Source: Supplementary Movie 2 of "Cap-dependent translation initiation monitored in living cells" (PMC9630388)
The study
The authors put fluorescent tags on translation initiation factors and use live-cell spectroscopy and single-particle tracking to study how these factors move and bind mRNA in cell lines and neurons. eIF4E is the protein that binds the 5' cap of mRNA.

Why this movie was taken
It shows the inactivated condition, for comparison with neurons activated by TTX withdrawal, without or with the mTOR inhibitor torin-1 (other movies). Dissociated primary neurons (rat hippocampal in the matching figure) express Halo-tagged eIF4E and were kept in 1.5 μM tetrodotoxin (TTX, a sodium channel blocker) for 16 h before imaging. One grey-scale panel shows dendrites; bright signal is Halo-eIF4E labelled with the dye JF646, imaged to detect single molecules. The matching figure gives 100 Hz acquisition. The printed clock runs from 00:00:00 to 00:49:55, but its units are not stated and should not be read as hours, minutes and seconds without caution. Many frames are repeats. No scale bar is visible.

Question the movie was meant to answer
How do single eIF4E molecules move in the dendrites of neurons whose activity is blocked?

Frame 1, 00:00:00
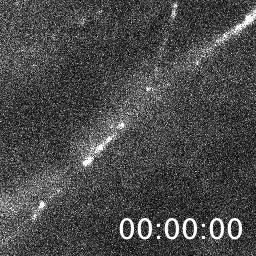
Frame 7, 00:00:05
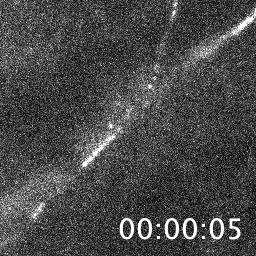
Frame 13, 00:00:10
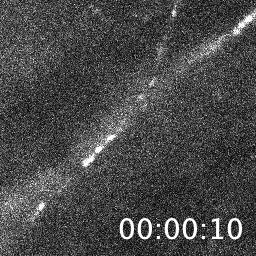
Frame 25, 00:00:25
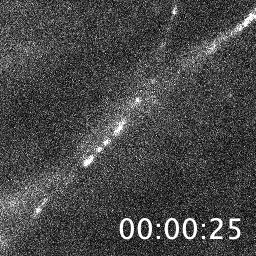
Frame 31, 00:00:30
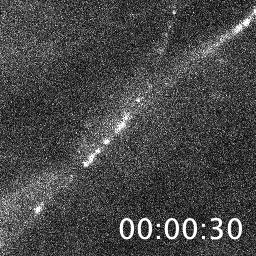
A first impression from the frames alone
EIF4E returns to a row of preferred places, including the place later held by the slow spot. Seen: eIF4E recurs at about four places along the stretch in sampled images far apart. The place of the slow spot (from about 00:13:25) is already occupied at 00:00:00, 00:00:25, 00:02:50, 00:10:00, 00:11:25 and 00:12:50, and a spot is there again at 00:22:50, after the slow spot was lost. A place nearer the thin process is occupied at 00:00:25, 00:00:30, about 00:05:40, 00:10:00, 00:24:15 and 00:37:05. By eye the places look roughly evenly spaced. Established: fine neurites can have varicosities, and mRNPs can sit at preferred stations. Inference: the neurite may be beaded with swellings or resident mRNPs that slow successive eIF4E molecules. This weakens the summary's contrast between 'sites' and 'molecules', because the slow spot may also have been a visitor to a site. The images are sparsely sampled, so chance recurrence on a line is a real alternative.

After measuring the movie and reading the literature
Translation factor revisits same places along thin neurite
In one silenced neuron, spots of the cap-binding protein eIF4E keep turning up at about the same five places along one thin neurite early and late in the movie; whether small swellings or binding partners hold them there is not settled.

The first reader saw eIF4E reappear at a row of places along a thin neurite in a TTX-silenced neuron, and guessed at beads or resident mRNPs. I straightened that neurite, measured all 600 sampled images, and asked whether places occupied late are those occupied early.

In the stretch named, they are. Five places (s~94, 107, 139, 159, 173 px) recur. Early and late position histograms correlate at 0.77. Moving the 179 late tracks as rigid units to random positions never matched this in 4000 trials; giving each track one vote leaves p=0.0015-0.016, and no single place carries the result. Mean brightness, needing no threshold, keeps its pattern in all six pairs of four epochs. Drift is negligible. The claim is narrow: one neurite, and only one of three stretches tested on it is clearly positive. Short tracks alone do not reproduce the pattern. The reader's frames check out 13 of 13, but many are crowded early images where a hit was likely. Even spacing fails.

What holds molecules there is not settled. My first impression was fast motion confined in small swellings. A control test weakened it: at three of five places successive positions are no closer than shuffled ones, which fits rapid mixing in a bead but also exchange of different molecules; at two of five (139, 173) steps are shorter than shuffled, so something there is slow. Local width does not consistently follow brightness. I still prefer geometry, at about even odds, because bright and dark stretches persist throughout, with resident binding partners at 0.3. A membrane marker and Halo alone would be needed, and neither exists here.

The slow spot began in the already-used 139 zone, then shifted to about 128. The reader is right that its starting place was recurrent, but it was not simply held there. Place 159 is partly a dim long-lived emitter.

In the activated movie recurrence is weak; in the torin-1 movie it comes from long static spots. No effect of condition can be claimed.

The paper says eIF4E mostly diffuses freely here, and Fig. 5b maps this same neurite as mainly fast with a few slower patches. Recurrence was not found in its text passages, Figs 5-6 or Supplementary Figs 8-9. Confined beta-actin mRNA in axonal boutons (PMC9804286) is the nearest result. What remains new is modest: fixed places of eIF4E occupancy in one silenced neurite, and a caution that eIF4E clusters need a geometry control.

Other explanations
1. Resident mRNPs or other partners capturing successive eIF4E: 0.3. For: slow steps at 139 and 173 (2 of 5); a near-static spot at 142.5 (47 detections, sd 0.81 px) and the slow spot; short-track profiles fail. Against: no step memory at 94, 107, 159. Can coexist with geometry.
2. Dim long-lived emitters fixed in place: 0.1 overall; likely contributes at 159 (dim line in most late images; sigma 1.39 px). Against as a full account: dropping 159 leaves r=0.88.
3. Chance on a crowded line: below 0.02 for this stretch.
4. Neurite height in the HiLo sheet, or other optical modulation: about 0.08. Drift and repeated frames are excluded; height variation is not, and could produce fixed bright and dark stretches.

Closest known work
Nearest opened: PMC9804286: in hippocampal axons ~40% of beta-actin mRNA lies in filopodia and boutons with confined diffusion; docks at actin patches. Same: compartments holding translation-related particles. Differs: mRNA, not eIF4E; no early/late recurrence of single protein molecules.
PMC11706780 (opened): stable pearls along axons, also with cytosolic HaloTag in culture. Differs: no eIF4E tracking; smaller, closer pearls (~0.6 um) than the 1.2-3.5 um gaps here.
PMC4764586 (opened): corralled beta-actin mRNA and ribosomes near focal adhesions; fibroblasts.
PMC6639396 (opened): Rgs4 mRNA docks at and leaves synapses; granules, minutes.
PMC3704785 (abstract only): spine trapping makes cytosolic diffusion anomalous.
Left as new: only that eIF4E occupancy in one TTX-silenced neurite recurs at fixed places. No eIF4E equivalent found in my title/abstract searches.

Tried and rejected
Regular spacing: no better than random. Short-track-only profiles: fail early vs late. Transient-only profile: weak (r=0.33). Lateral swelling by width: inconclusive. Confinement from step sizes: not established once tested against time-shuffled positions and control windows, so my earlier stronger wording was withdrawn. Other stretches of the neurite: borderline and absent. Physical time not assigned because the clock units are unstated.

